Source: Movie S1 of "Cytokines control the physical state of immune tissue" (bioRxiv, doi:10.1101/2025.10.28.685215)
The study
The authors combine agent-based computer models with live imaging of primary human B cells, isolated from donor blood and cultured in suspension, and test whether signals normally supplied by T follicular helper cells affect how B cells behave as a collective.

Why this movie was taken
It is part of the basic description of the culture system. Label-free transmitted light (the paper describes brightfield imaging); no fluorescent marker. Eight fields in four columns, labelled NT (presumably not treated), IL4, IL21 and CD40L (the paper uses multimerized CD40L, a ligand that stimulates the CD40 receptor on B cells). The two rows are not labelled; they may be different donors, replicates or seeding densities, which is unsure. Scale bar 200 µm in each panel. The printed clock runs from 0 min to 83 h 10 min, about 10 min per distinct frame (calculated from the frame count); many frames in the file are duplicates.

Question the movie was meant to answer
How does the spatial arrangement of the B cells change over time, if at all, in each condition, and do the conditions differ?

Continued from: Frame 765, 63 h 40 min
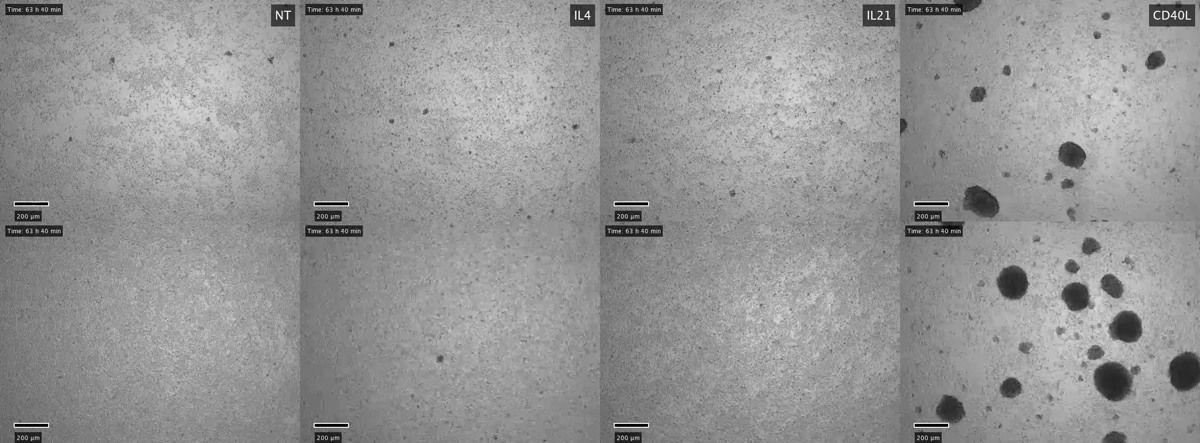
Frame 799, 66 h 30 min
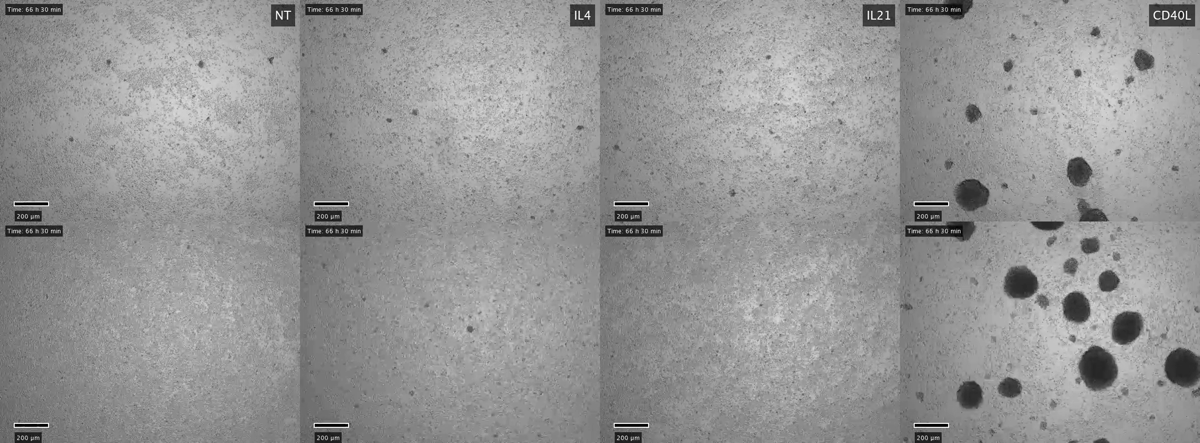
The CD40L-treated B cells keep fusing aggregates and rounding older ones. In the denser culture, a small aggregate reaches the largest body by about 65 h, flattens against it by 65 h 40 min, is only a nub by 66 h and has vanished into the outline by 66 h 30 min. The large body barely grows, since a roughly 80 µm aggregate adds only a few percent to its volume. Another clump travels about 270 µm toward a large body yet stops just short, while two small neighbours hold their spacing, so approach remains selective.

In the sparser culture, two small clumps join by 64 h 40 min, compact by 65 h 40 min, then attach to a large aggregate entering the field, showing stepwise merging. The elongated mass there rounds up, again as expected for adhesive, rearranging cells.

Untreated, IL-4 and IL-21 cells form no large aggregates, but the sparser IL-4 and IL-21 fields now each hold about a dozen small compact bodies, up from six to eight at 42 h, against about five without treatment. Cytokine alone may therefore allow weak sticking. Isolated bodies in the denser IL-4 field and the sparser untreated field move roughly 150 to 250 µm with little growth, so transport does not require stimulation.

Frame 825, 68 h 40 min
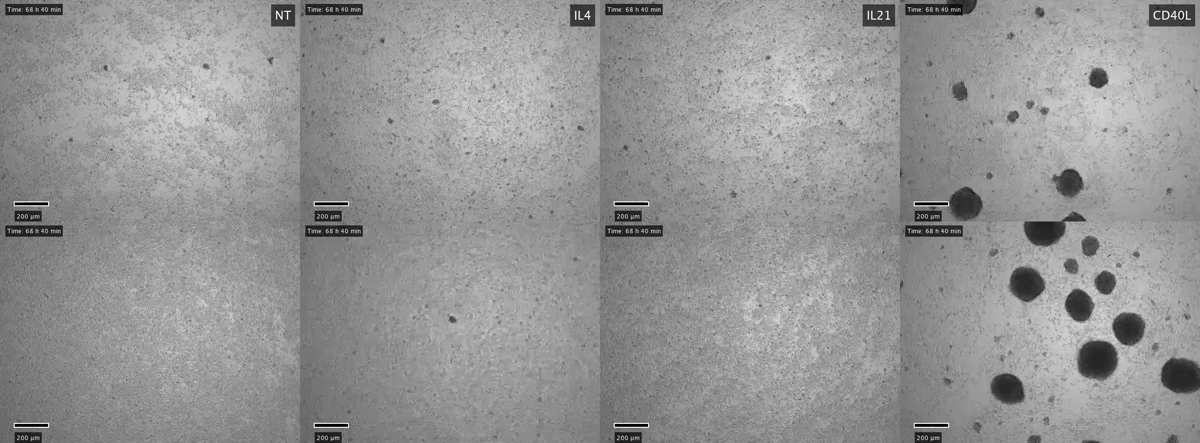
The CD40L-treated B cells continue fusing aggregates, and the denser culture shows a complete sequence. Two aggregates roughly 90 µm apart close in, touch by 67 h 20 min and pass through a notched mass to a compact oval of about 200 by 170 µm by 68 h 40 min, again consistent with strong adhesion and cell rearrangement. The small clump I described as stopping just short of a large body had only paused: it attaches by 67 h 20 min and is smoothed into the outline about an hour later. The two small neighbours above still hold their spacing.

In the sparser culture, a medium aggregate becomes rounder while travelling about 270 µm, and a large one gains a small attached clump. Three small clumps gather nearby without joining, so transport again outpaces capture.

Untreated, IL-4 and IL-21 cells form no large aggregates. In the denser IL-4 field, however, a small clump approaches the travelling compact body of about 45 µm, touches it at about 68 h and cannot be told apart from it by 68 h 20 min. Limited sticking may therefore occur without CD40L, although debris is not excluded.

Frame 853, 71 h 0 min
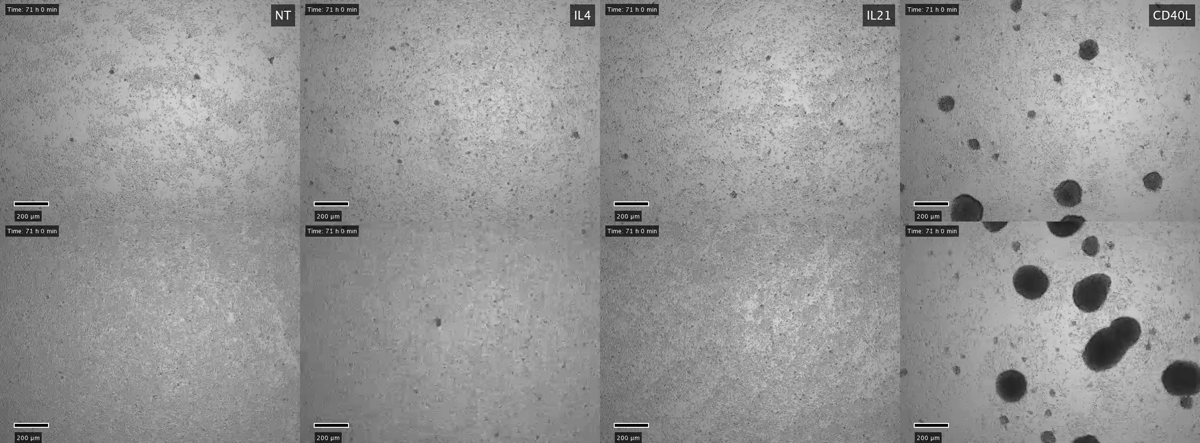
The CD40L-treated B cells now fuse some of their largest aggregates. In the denser culture, the roughly 240 µm body and its 190 µm neighbour hold a narrow gap until about 69 h 20 min, nearly close it by 69 h 50 min and share a broad neck by 70 h 20 min. At 71 h the mass is still notched and about 400 µm long, so adhesion has outpaced cell rearrangement.

Above it, a medium and a small aggregate join an oval one almost together around 69 h 50 min and blend into a tapered body by 71 h. The small one had long kept its distance from another neighbour, so that spacing reflected missed contact, not inability to fuse. The neighbour stays free and comes very close to a passing large body at 70 h 20 min without joining, suggesting that contact must be sustained.

In the sparser culture, an attached clump is absorbed and its host rounds up, but the three gathered small clumps spread apart. Untreated, IL-4 and IL-21 cells form no large aggregates; small compact bodies remain most numerous in the sparser cytokine fields.

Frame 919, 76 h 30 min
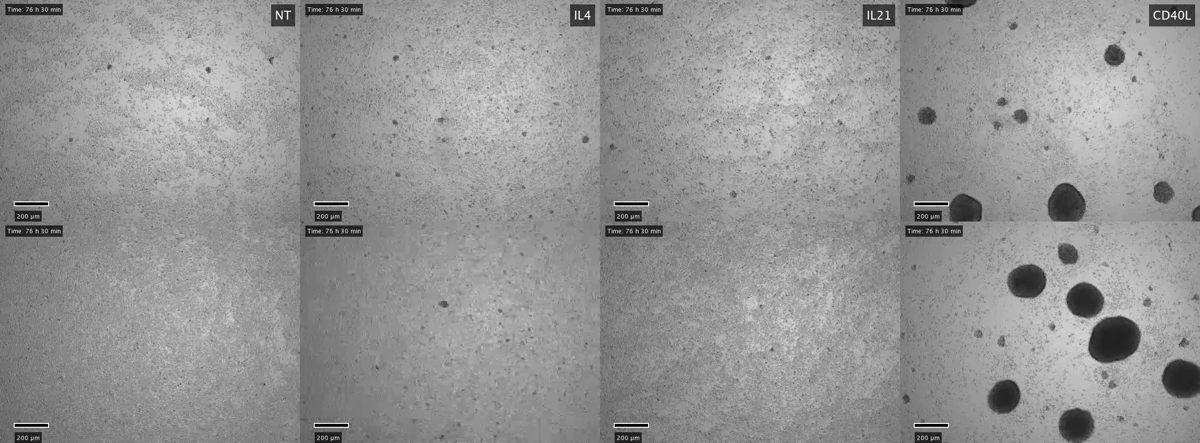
The CD40L-treated B cells now let rearrangement catch up with adhesion in the denser culture's largest mass. Its deep notch is nearly gone by 72 h, and it shortens from about 400 µm to a smooth oval of roughly 320 by 265 µm by about 74 h 40 min, then changes little. Fast early relaxation followed by slowing fits a viscous, cohesive tissue. Smaller pairs compacted within one or two hours, which revives my idea that larger masses round more slowly. Size is not everything, though: the tapered body, equivalent to about 225 µm across, needs until about 75 h 40 min to round. It then drifts close to the largest mass without touching it. A further aggregate of about 210 µm drifts in from outside, so the field is not a closed population.

In the sparser culture, an aggregate entering the field meets a resident one by 72 h 50 min. They form a waisted mass by 73 h 20 min and a compact body about 230 µm wide by 76 h 30 min, partly cut off by the field edge. Two small clumps nearby touch at about 72 h 20 min and are one body within 20 min, whereas another comes close to it at 74 h 20 min and moves away again.

Untreated, IL-4 and IL-21 cells form no large aggregates. Small compact bodies increase further in the IL-4 fields.

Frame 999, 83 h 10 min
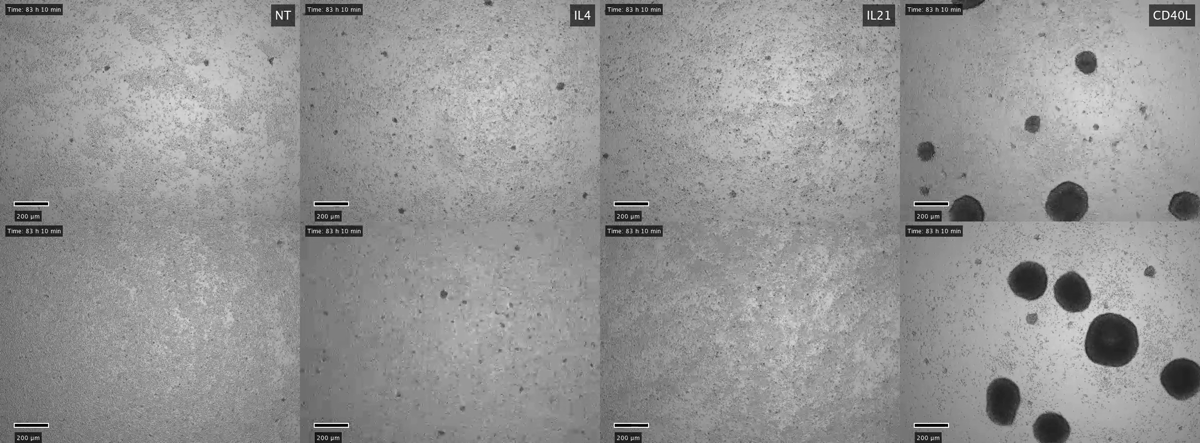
The CD40L-treated B cells are still fusing and rounding as the recording ends. In the denser culture, a small aggregate touches a large one by 77 h 50 min, forms a tapered shoulder by 78 h 40 min and is largely absorbed by 79 h 50 min. Another pair joins by 82 h and is an oval of roughly 290 by 205 µm at the end. The largest mass becomes nearly round by about 78 h 40 min, widens to roughly 325 µm by 80 h, and only then takes in a small clump at about 81 h. The plateau I described at 76 h 30 min was therefore a pause in slow relaxation; its widening is too fast for division, so the mass may also be flattening. Two large neighbours stay separated by only a narrow gap, so proximity still does not guarantee capture.

In the sparser culture, two of three small clumps touch at 77 h 10 min and fuse within half an hour, while the third moves off and is absorbed by a medium aggregate from 77 h 50 min. A resident aggregate and an entering one also merge and round.

Loose cells remain, so aggregation is incomplete. At both densities only CD40L sustains large-scale aggregation, probably by strengthening adhesion. IL-4 cells end with more small compact bodies than untreated cells at both densities, the largest about 45 to 50 µm, and untreated and IL-21 cells otherwise end as flat layers with patches and gaps.

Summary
CD40L turns a dispersed layer of human B cells into a coarsening, fluid-like population of aggregates. CD40 signalling probably raises adhesion, so cells that meet stay together, and movement (by crawling, traction or flow) supplies the encounters. Dense, motile aggregates are also reported for B cells given anti-CD40 with IL-4 (PMC5410582). At 0 min no field has large aggregates. With CD40L, small clumps appear by 3.5 to 5 h and grow by gathering cells. Aggregate number then falls as they merge, from about 26 h in the sparser culture and after about 31 h in the denser one. By 42 h the largest reach about 100 µm. From about 44 h whole aggregates collide, form necked masses and usually round up within one to a few hours, as expected if strongly adhesive cells exchange neighbours. Movie S2 of the same study supports this: dark and pale aggregates fuse and the boundaries between them blur over hours. The largest fusion here, in the denser culture, begins around 70 h and is a nearly round body, about 325 µm across, at 83 h 10 min. Untreated and IL-21 cells remain mostly a flat layer. IL-4 cells also stay mostly flat, but slowly accumulate small compact bodies.

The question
The movie answers this clearly for visible arrangement, but only partly for mechanism. CD40L-treated B cells go from dispersed at 0 min to many compact aggregates at 42 h, fusing masses at 57 h 50 min, and fewer, larger, rounder bodies at 66 h 30 min and 83 h 10 min. Both CD40L fields do this, with larger aggregates in the denser one. Neither cytokine alone nor culture time produces large aggregates. The early groups in the denser untreated field also appear briefly with IL-4 and IL-21 and then even out, so they mark settling rather than treatment. Later, flat patches sharpen in the sparser untreated field and persistent pale gaps open in the denser IL-21 layer. Adhesion, division, survival and flow cannot be separated, and two unlabelled fields per condition do not establish reproducibility.

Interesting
1. Aggregate volume may outgrow fusion. Treating aggregates as spheroids, visible volume in the denser CD40L field rises roughly 1.6-fold from 66 h 30 min to 83 h 10 min. Entry from outside is seen and could explain about a third of this. Aggregates with no obvious capture also gain about 15 to 20% in apparent volume over 6 to 8 h, so recruitment or division may contribute. The largest one widens too fast for division, so flattening can inflate the estimate. Confidence is low. Dye dilution, EdU, a division blocker and three-dimensional whole-well imaging would test this.

2. Some B cells remain loose between CD40L aggregates at 83 h. They may be unresponsive, dying, shed or not yet captured. I am confident they persist, but not why. Sorting loose and aggregated cells for viability, CD40, LFA-1 and ICAM-1, then mixing them again, would distinguish these.

3. IL-4 may support limited clustering. In the sparser field, compact bodies rise from about 2 at 31 h to about 15 at 83 h, against about 6 untreated; the denser field ends with about 10 against 1. The largest reach only 45 to 50 µm. IL-21 shows a weaker rise, chiefly at low density. IL-4 may give weak adhesion, but dying cells or debris are possible; confidence is low to moderate. Higher magnification, a viability dye, LFA-1 blockade and more donors would help.

